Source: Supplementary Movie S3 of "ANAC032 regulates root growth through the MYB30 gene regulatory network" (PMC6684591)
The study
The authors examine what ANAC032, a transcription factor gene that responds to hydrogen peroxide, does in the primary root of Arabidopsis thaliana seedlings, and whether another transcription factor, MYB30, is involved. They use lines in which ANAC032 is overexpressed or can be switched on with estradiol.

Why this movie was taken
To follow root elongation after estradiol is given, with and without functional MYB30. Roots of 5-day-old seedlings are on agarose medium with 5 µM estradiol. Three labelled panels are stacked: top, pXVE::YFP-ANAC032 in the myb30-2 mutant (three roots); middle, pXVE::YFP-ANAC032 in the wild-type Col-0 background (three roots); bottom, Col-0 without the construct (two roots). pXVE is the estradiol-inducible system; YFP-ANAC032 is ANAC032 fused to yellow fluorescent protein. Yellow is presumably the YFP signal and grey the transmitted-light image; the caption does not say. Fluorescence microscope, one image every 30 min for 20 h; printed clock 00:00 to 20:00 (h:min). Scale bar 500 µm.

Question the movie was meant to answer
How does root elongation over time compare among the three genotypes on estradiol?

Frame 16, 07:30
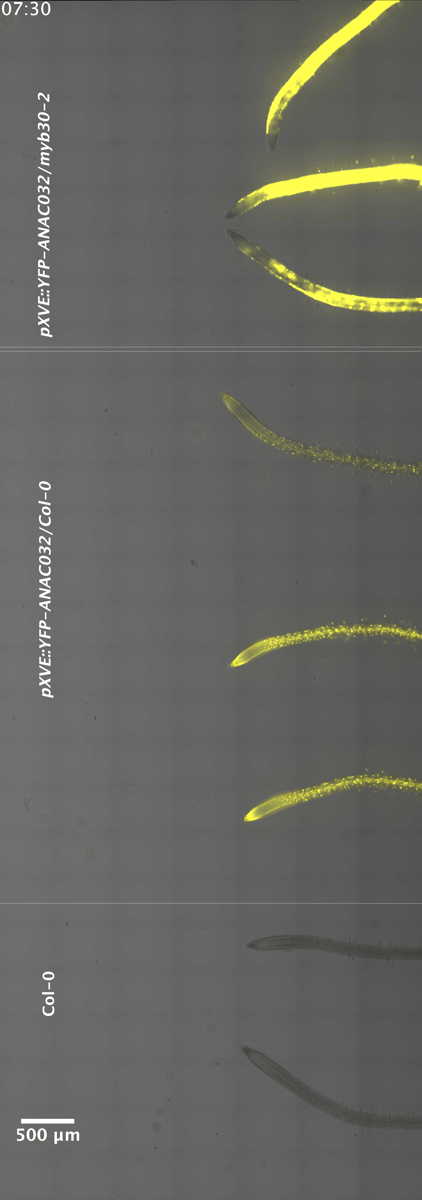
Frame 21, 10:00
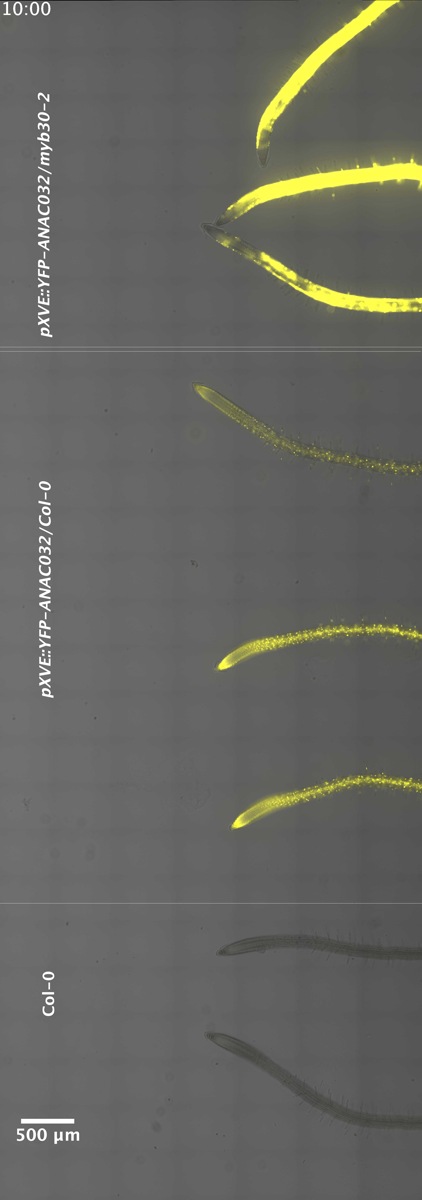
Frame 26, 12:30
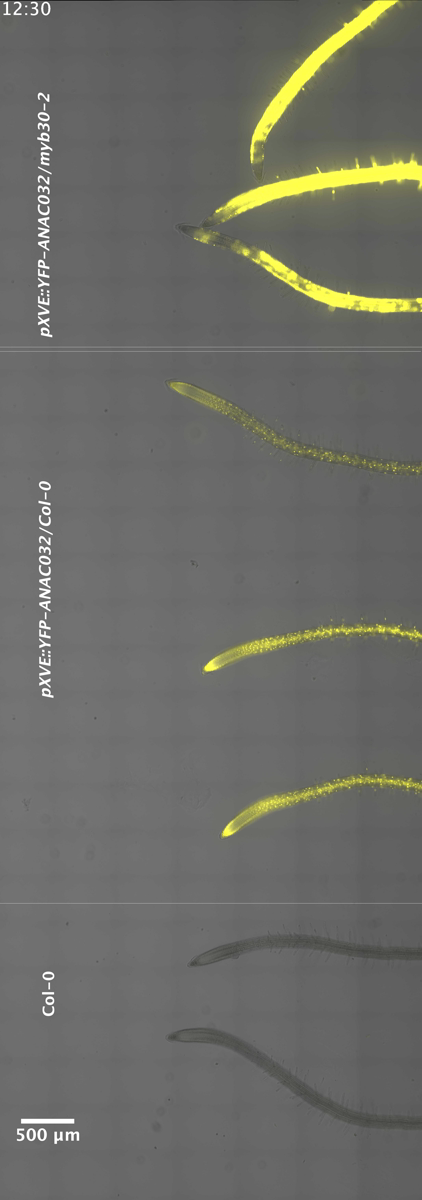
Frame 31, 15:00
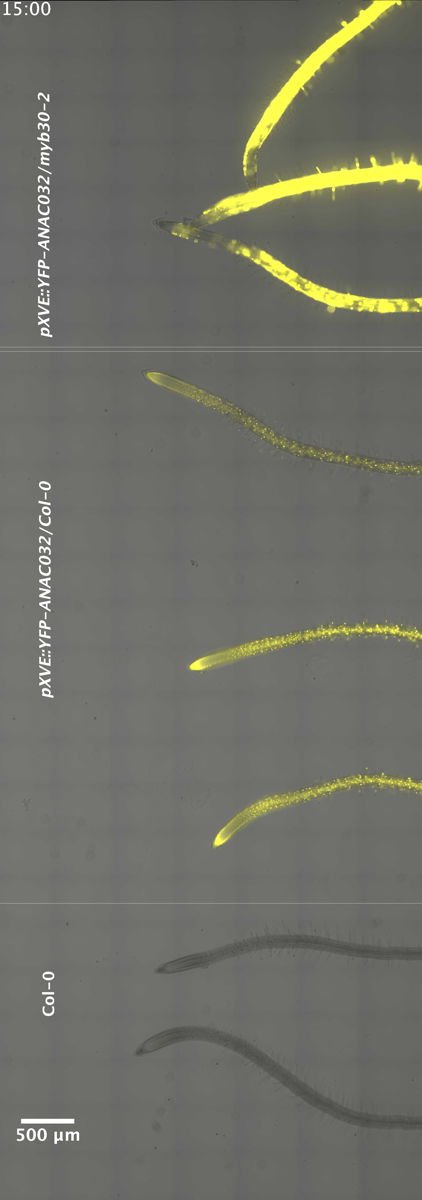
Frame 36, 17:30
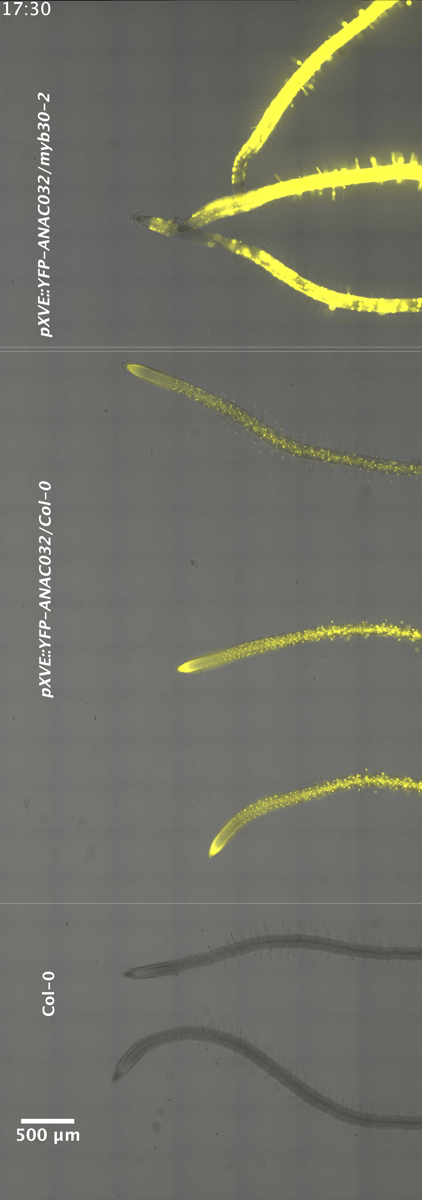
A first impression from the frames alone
Late loss of speed occurs only in construct-carrying roots with functional MYB30. Frames: early slowing is similar in both backgrounds. After about 15:00 all three construct-carrying roots in the Col-0 background lose further speed, while none of the three myb30-2 roots clearly does, although myb30-2 mature tissue is far brighter. Inference: ANAC032 may act in two phases, an early restraint that does not need MYB30 and a later one that partly does. Unequal induction near the tip, few roots and the missing construct-free myb30-2 control are serious alternatives.

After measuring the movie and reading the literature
Late root slowing: too few clean mutant roots
In this film 3 of 3 roots making extra ANAC032 slow again late on, while 2 of 3 such roots lacking MYB30 do not and the third slows a little, but only one of those mutant roots grows with a free tip, needed controls are missing, and a second root set in the paper shows no late slowing.

The tests that would show a MYB30 effect cannot be run on these films: there is no myb30-2 root without the construct, no rescued mutant and no set matched for YFP. What can be tested is whether the late change of speed is there.

It partly is. From 10-15 h to 15-20 h, 3 of 3 induced roots with MYB30 slow, to 0.73, 0.75 and 0.71 of their speed. Of the three induced mutant roots, 2 do not slow (1.15, 1.06) and one loses 15%. Neither construct-free root slows clearly (1.00, 0.94). Specks in the medium stay in place, so this is not drift, and the sign survives other split times, with smaller gaps at the extremes. Along the root's arc the gap narrows, and one mutant root (0.84) matches one root with MYB30 (0.83). Three roots against three cannot give a two-sided permutation p below 0.10.

The mutant roots also grow into one another. The middle root's tip meets the lower root at about 10 h, and the upper tip reaches the middle root at about 15 h, when the difference is said to begin. Only the lower root keeps a free tip. Contact makes the measurement unsafe, but it is not a ready explanation: barriers are reported to slow roots, and a hand-read arc for the upper root shows no slowing.

Dose gives a divided answer. In the distal 250 um the mutants are dimmer (27, 33, 9 against 36, 100, 102) and dimmer tips go with less late slowing. Just behind, at 250-700 um, two of the three mutants are brighter than any root with MYB30, and that signal does not follow the slowing. One root with MYB30 is nearly as dim at the tip as the mutants and still slows. Induction may contribute; it is not shown to be the cause.

The paper's larger sets decide how far to go. With ten roots per line, the late fall is small with MYB30 (0.85) and smaller without (0.95; Col-0 0.92), and mean lines separate within four hours. With seven other induced Col-0 roots, speed rises late, from about 21 to 29 um/h (read by eye). A separate late MYB30 phase is therefore not supported, though not refuted. The authors already report that MYB30 contributes partly. Seen: eight speeds, two contacts, uneven YFP. Untested: why the roots differ.

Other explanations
1. A late, partly MYB30-dependent phase of ANAC032 action. For: M 3 of 3 slow, T 2 of 3 do not, controls 0 of 2; Fig. 6b same direction (0.85 v 0.95); MYB30 mRNA about 4.5 at 6 h and 14 at 24 h (Fig. 6a). Against: Fig. 3c, n = 7, no late drop; separation already within 4 h in Fig. 6b; one mutant root with a free tip; no construct-free myb30-2. About 12%.
2. myb30-2 roots simply hold speed better on estradiol, without ANAC032. Untested: no such root filmed. On MS, 35S::ANAC032-VP16x2 in myb30-2 is no longer than Col-0 (Fig. 5b), which is not the same test. About 10%.
3. Tip-zone dose alone. For: distal YFP, rho -0.89. Against: M1, and the reversed signal at 250-700 um. Undecided, a possible part of the best explanation.
4. Drift, ageing or tracking. Against: specks fixed, Col-0 ratios 1.00 and 0.94. Under 5%. M1's steep fall after 17:30 comes as it nears its panel edge, so a local cause for that root is not excluded.

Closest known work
PMC6684591 (source, opened) is nearest: same lines, same assay, inhibition by ANAC032 partly relieved in myb30-2. Left as new: only the split into an early and a late phase, which is not supported here.
PMC6284570 (opened, passages): MYB30 restrains root cell elongation under ABA; no ANAC032, no time-resolved phases in the passages read.
PMC8651006 (opened, passages): barrier contact reduces Arabidopsis root growth with step-like growth; artificial barriers, not neighbour roots; it predicts slowing of T1 and T2, against contact as the reason they stay fast.
PMC8110921 (search abstract only): review of ROS-linked root networks.

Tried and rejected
Phase correlation of the left strip for drift: late values are spoiled by growing tips and bubbles; replaced by fixed specks, of which one top-panel speck is spoiled by the passing root and another was found in only 9 frames. Background by time percentile left ghosts. Smoothed paths underestimated the last window; replaced by local quadratic fits. First YFP sampling went off-axis; replaced by re-centred sampling. T1 YFP after frame 31 is invalid (it lies on T2), T3 from frame 21 may include T2, and bright mature tissue is display-saturated. My earlier wording that induction and contact cause most of the difference was withdrawn after a check and PMC8651006. My earlier statement that M1 and T3 overlap in late distal YFP was too strong (46, 44 v 33, 32). Searches 23-25 and 28-30 found no two-phase ANAC032/MYB30 report.

